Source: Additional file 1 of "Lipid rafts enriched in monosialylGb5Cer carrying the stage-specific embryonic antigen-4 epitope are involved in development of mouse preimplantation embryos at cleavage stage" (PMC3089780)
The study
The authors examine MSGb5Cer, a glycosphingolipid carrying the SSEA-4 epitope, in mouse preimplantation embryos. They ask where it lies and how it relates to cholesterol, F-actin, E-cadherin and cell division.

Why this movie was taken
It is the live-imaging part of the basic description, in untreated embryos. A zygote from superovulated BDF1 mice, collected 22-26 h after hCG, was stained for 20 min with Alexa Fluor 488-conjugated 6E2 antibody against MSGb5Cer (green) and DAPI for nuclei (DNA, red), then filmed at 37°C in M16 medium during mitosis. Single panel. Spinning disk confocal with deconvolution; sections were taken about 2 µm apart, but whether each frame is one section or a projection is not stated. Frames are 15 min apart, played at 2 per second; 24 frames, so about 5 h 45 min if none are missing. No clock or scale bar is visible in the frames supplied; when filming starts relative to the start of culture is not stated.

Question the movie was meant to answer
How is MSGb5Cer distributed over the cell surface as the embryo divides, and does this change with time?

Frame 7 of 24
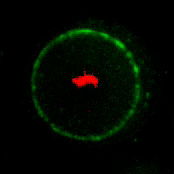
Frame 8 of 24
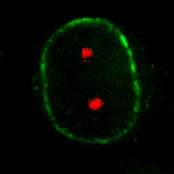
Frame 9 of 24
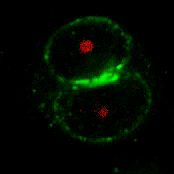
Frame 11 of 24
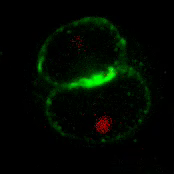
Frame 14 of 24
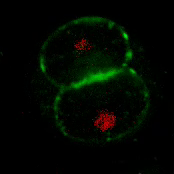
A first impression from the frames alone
Prelabelled MSGb5Cer goes from no equatorial band to strong contact enrichment within one 15-min interval and stays there. Frames: in late anaphase the equator carries no symmetrical band. One frame later the contact is far brighter than the thinned free surface, and it stays bright for at least 30 min. Earlier estimates put the contact at three to four times the free surface, more than two apposed membranes should give. Inference: the antibody was applied beforehand, so existing surface lipid was probably gathered during ingression rather than newly delivered. Alternatives are recycled antibody-bound lipid, folded or tilted membrane, and crosslinked patches dragged by the cortex. The whole step falls in an unsampled gap.

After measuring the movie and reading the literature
Labelled surface lipid gathers where zygote divides
When a fertilised mouse egg divides, an antibody-labelled fatty molecule on its surface concentrates between the two daughter cells and then thins out; the paper reports this, and its figure includes a time point, missing from the movie, that shows the rise taking longer than one frame.

The tests that would decide mechanism, an inert membrane dye, Fab labelling, fast full volumes and inhibitors during ingression, do not exist for this movie. What follows is a description of one division in one embryo; the paper has no other movie.

In that embryo labelled MSGb5Cer is enriched at the new contact in 16 of 16 post-division frames. Contact signal per unit length is 8 to 13 times the median free surface in frames 9-12, or 7-8 times after background subtraction, falling to about 2 at frame 24. The reader's three to four fits only late frames.

The timing claims fail. Matched by eye, movie frames 8 and 9 are the 150- and 180-min panels of Figure 2A; the dimmer, V-shaped 165-min panel is missing from the movie. Figure 2B shows a rise from 165 to 240 min. The 195- and 240-min panels seem to be one image, so times near the peak are uncertain. Enrichment does not stay: a central box halves between frames 11 and 13.

Frame 8 has no conspicuous band, yet both equatorial sectors brighten 1.22-1.36 fold with 30-degree half-widths, more than in any earlier interval. With 15-degree half-widths the left rise is only 1.06-1.15, overlapping earlier changes. This weak bias agrees with the authors' statement that accumulation starts at 150 min.

Gathering of existing surface lipid remains the best guess. Label was washed off before filming, the free surface is dimmer after division, and cytochalasin D reduces interface label in two-cell embryos. Several measurements do not help it. A rotational sum falls by about a third between frames 8 and 9, so conservation is not shown. Later loss from the contact has no matching free-surface gain. A fixed packet spreading in the contact is not robust: the section sum falls 31% between frames 12 and 13.

Folding is the strongest rival: early contacts are broad and forked, and late ones approach two flat membranes. Cross-linking is less likely as sole cause, since fluorescent MSGb5Cer without antibody also prefers the two-cell contact. Recycling is not excluded; internal spots increase mainly after division, by an imperfect count.

The source paper reports, plots and replicates the accumulation and proposes actin transport. I opened all seven of its figures; only Figure 2 shows this experiment. Nothing biologically new remains; the useful correction is the missing frame.

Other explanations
1) Folded or tilted membrane without lipid selectivity: about 60% as contributor, 25% as main cause. For: contact width 10-11 px in frames 9-11 against 7 px later, forked right end, haze; late ratio about two membranes. Against: BODIPY-GM1 is even at the 2-cell stage, though not tested in ingression; the free surface dims. Deciding test (membrane dye) not available.
2) Cross-linked patches dragged by the cortex: about 25% as contributor. For: 6E2 is used as an antibody, not shown to be monovalent; 100 ug/ml aggregates the lipid. Against: BODIPY lipid alone, and with 15 ug/ml 6E2, shows the same preference at the 2-cell stage. Not tested in dividing zygotes.
3) Recycling of internalised label: about 10%. For: internal spots rise from 0.6-2.2 per 1000 px in frames 1-8 to 6-8 in frames 16, 18-20. Against: few spots precede division. Limits: frame 9 already reads 4.1, the mask failed in frames 12, 15 and 17, was cut in others, and spots were not checked by hand.
4) Newly delivered lipid as the signal source: below 5%, as it would be unlabelled apart from residual free antibody (inference).
5) Focus shift as whole cause: below 5%; 16 of 16 later frames show enrichment and the paper plots six embryos. It may explain the imbalance between frames 8 and 9.

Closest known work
PMC3089780 (source, opened, text and figures): same embryo, same accumulation, plotted, same actin-driven proposal. Left as new: only re-measured ratios, the weak two-sided equatorial rise in one embryo, and the missing movie frame; no new biology. 
Cited there, originals not opened: Comiskey and Warner, GM1 at furrows of mouse 2- and 4-cell embryos; Burgess and co-workers, GM1 at the equatorial membrane of sea urchin eggs at mid-anaphase. Same: raft lipid at furrow. Different: lipid, stage or species. 
PMC6982094 (opened at passages): review repeating the GM1 furrow result. 
PMC9550178 (opened at passages): ceramide phosphoethanolamine delivered to the fly spermatocyte furrow by the endocytic route; different lipid and source. 
PMC3318597 (not available; title only).

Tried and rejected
Saturation: too few pixels, and it lowers the ratio. Global display rescaling at frames 8-9: total green rises about 10% while contact rises and free surface falls. Duplicate movie frames: none, green correlations 0.27-0.97. Bleaching as the cause of free-surface thinning: slow over frames 1-7, no fall at frame 8, abrupt at frame 9. Two apposed membranes alone: insufficient in frames 9-14, nearly sufficient by frames 21-24. My earlier 'fixed packet' reading: not robust. My earlier use of the mass sum as support for conservation: withdrawn, it does not balance. Ten literature searches or fewer: nine were run; none gave a closer match.

